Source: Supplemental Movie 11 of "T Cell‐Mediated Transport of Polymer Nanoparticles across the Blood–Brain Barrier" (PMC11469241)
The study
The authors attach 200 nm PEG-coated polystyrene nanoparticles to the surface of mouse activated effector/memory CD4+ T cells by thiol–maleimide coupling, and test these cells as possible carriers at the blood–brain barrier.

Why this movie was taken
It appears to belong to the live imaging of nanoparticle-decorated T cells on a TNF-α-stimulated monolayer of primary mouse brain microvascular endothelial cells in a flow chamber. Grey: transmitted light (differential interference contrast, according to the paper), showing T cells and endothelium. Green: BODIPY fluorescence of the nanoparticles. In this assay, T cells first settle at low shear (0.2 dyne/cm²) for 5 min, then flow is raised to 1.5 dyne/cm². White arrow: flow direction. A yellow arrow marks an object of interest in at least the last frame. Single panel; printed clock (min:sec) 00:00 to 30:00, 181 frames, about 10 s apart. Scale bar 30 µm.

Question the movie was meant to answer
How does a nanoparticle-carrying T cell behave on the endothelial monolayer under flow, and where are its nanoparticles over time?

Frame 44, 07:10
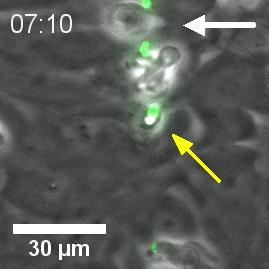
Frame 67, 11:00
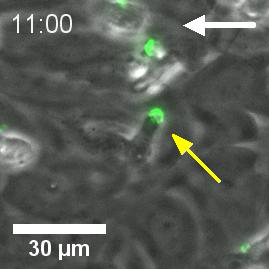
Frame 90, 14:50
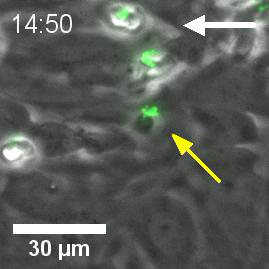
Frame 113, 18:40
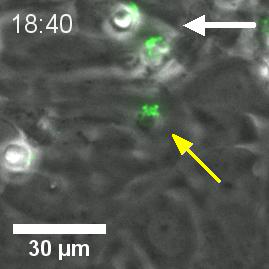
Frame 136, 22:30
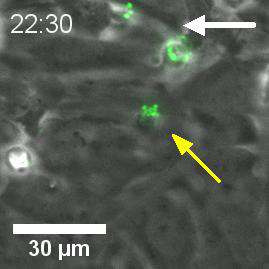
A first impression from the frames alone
The T cell body leaves while nearly all its surface cargo stays at the crossing site. Frames: the bright body shrinks to a knob (06:50-08:30) and a granular dark body emerges and moves downstream. The BODIPY cluster stays put to 30:00, with no visible tail by 18:40. Knowledge: the uropod is the last part of a T cell to cross and gathers surface glycoproteins, and loss of phase brightness is the usual sign of crossing. Inference: cargo coupled to surface proteins is sorted to the rear and lost by uropod scission or stripping. The crossing step would then strip the carrier, which matters directly for delivery.

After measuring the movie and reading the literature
T cell crosses, its tail and cargo stay
In this film one immune cell squeezes through a layer of brain blood-vessel cells and pulls away, leaving nearly all of its visible nanoparticle cargo, with what looks like a piece of its tail, at the crossing point, as the authors themselves report.

One T cell carrying nanoparticles crosses a brain endothelial monolayer and leaves its cargo at the crossing site. Depth, scission and tethering could not be tested, because the movie has no membrane dye and no z-stack. The observation is sound, and it is the authors' own point for this film.

The cell shrinks to a bright knob. Bright pixels at the site fall from 698 at frame 37 to nearly none by frame 60, while a dark granular body spreads away. A link narrows over frames 80-85 and is not visible after about frames 87-93. The body moves off and the green cluster does not: its centroid SD is 0.33 px or less for 14 minutes, with drift of at most 0.1 px. Site fluorescence stays near 30,000 units, against at most 359 along the body's path. The threshold-free check agrees. A speck does leave with or near the body, so "nearly all" is the right wording. Saturation and up to 5-9% leakage from a neighbour make the share approximate. The measurement can see cargo that travels: in Movie 4 it follows a cluster over 83 px with a crossed cell.

A dark spot beside the cluster suggests that part of the tail stayed too. Three results limit this. The spot fades from 168 to 59 px on one measure. The same measure cannot serve as a negative control in Movie 5, because it fires before that cell arrives. Movie 10 shows no stable spot beside its deposit (all). Tail breakage remains the best explanation, at about 75%, with particle stripping the main rival.

Counting arrowed crossing cells with particles in the movies opened, cargo is left in 2 of 3 and kept in 1 of 3. So the general claim that crossing strips the carrier is not supported as a rule. Sorting through surface-protein coupling is untested.

Figure S12 is made from this movie and is captioned as a T cell breaking apart and losing its nanoparticle-functionalised uropod. The text gives uropod clustering, shear and integrin loss as possible causes of static losses, and Figures 7 and S6 show lower signal in crossed cells and shed particles. Tail deposits and late uropod release are known in neutrophils.

What is left is whether the remnant is luminal, as captioned, or within or beneath the monolayer. Confocal sections with membrane and junction labels would tell.

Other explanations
1. Particles pulled off the membrane, with little or no cell tail. For: the dark spot fades; Movie 10 leaves particles without a stable dark spot (109 px falling to 16-17, positions not fixed). Against: narrowing link and dark knob adjoining the cluster. About 15%.
2. Body still joined by an unseen tether. For: no membrane dye. Against: the body moves far away while the cluster is still for about 14 min. About 8%.
3. Another cell, or no crossing. Against: continuous emergence from the knob. About 2%.
4. Drift, bleaching or splice. Against: drift at most 0.1 px, site sum steady within about 16%. Below 1%.
Depth is a separate, open question. Sharpness ranges overlap: deposit 0.09-0.14, Movie 10 0.09-0.17, bright upper cell 0.06-0.12. My earlier comparison of the spot with the crossed body is withdrawn: the measured 'body' object stays at about x 93-101, y 119 while the body moves on, so it is probably an endothelial feature.

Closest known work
Nearest: PMC11469241 (source, opened): same movie, same event, same explanation. Nothing new is left except an untested depth question and approximate numbers for cargo kept at the site.
PMC6456621 (opened): extravasating neutrophils elongate and deposit microparticles from the trailing edge; different cell, no conjugated cargo.
PMC10431918 (opened): neutrophil uropod stays trapped at the basolateral vessel wall and detaches late, with CD31 promoting release; no cargo.
PMC13694715, PMC7806483 (abstract openings only): uropod de-adhesion; neutrophil trails.

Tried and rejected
Sharpness as depth cue: overlapping ranges. Dark-spot measure as a control in Movie 5: fires before arrival, so no use as a negative control. Dark-spot comparison with the crossed body: hit a fixed feature. Body tracking before frame 99: unreliable. Small green box: apparent fall from about 20,000 to 11,000 came from cutting the cluster; the larger box is steady. Movie 4 first box: apparent late fall to 5,606 was box clipping; unclipped value 13,071. Drift and bleaching rejected.

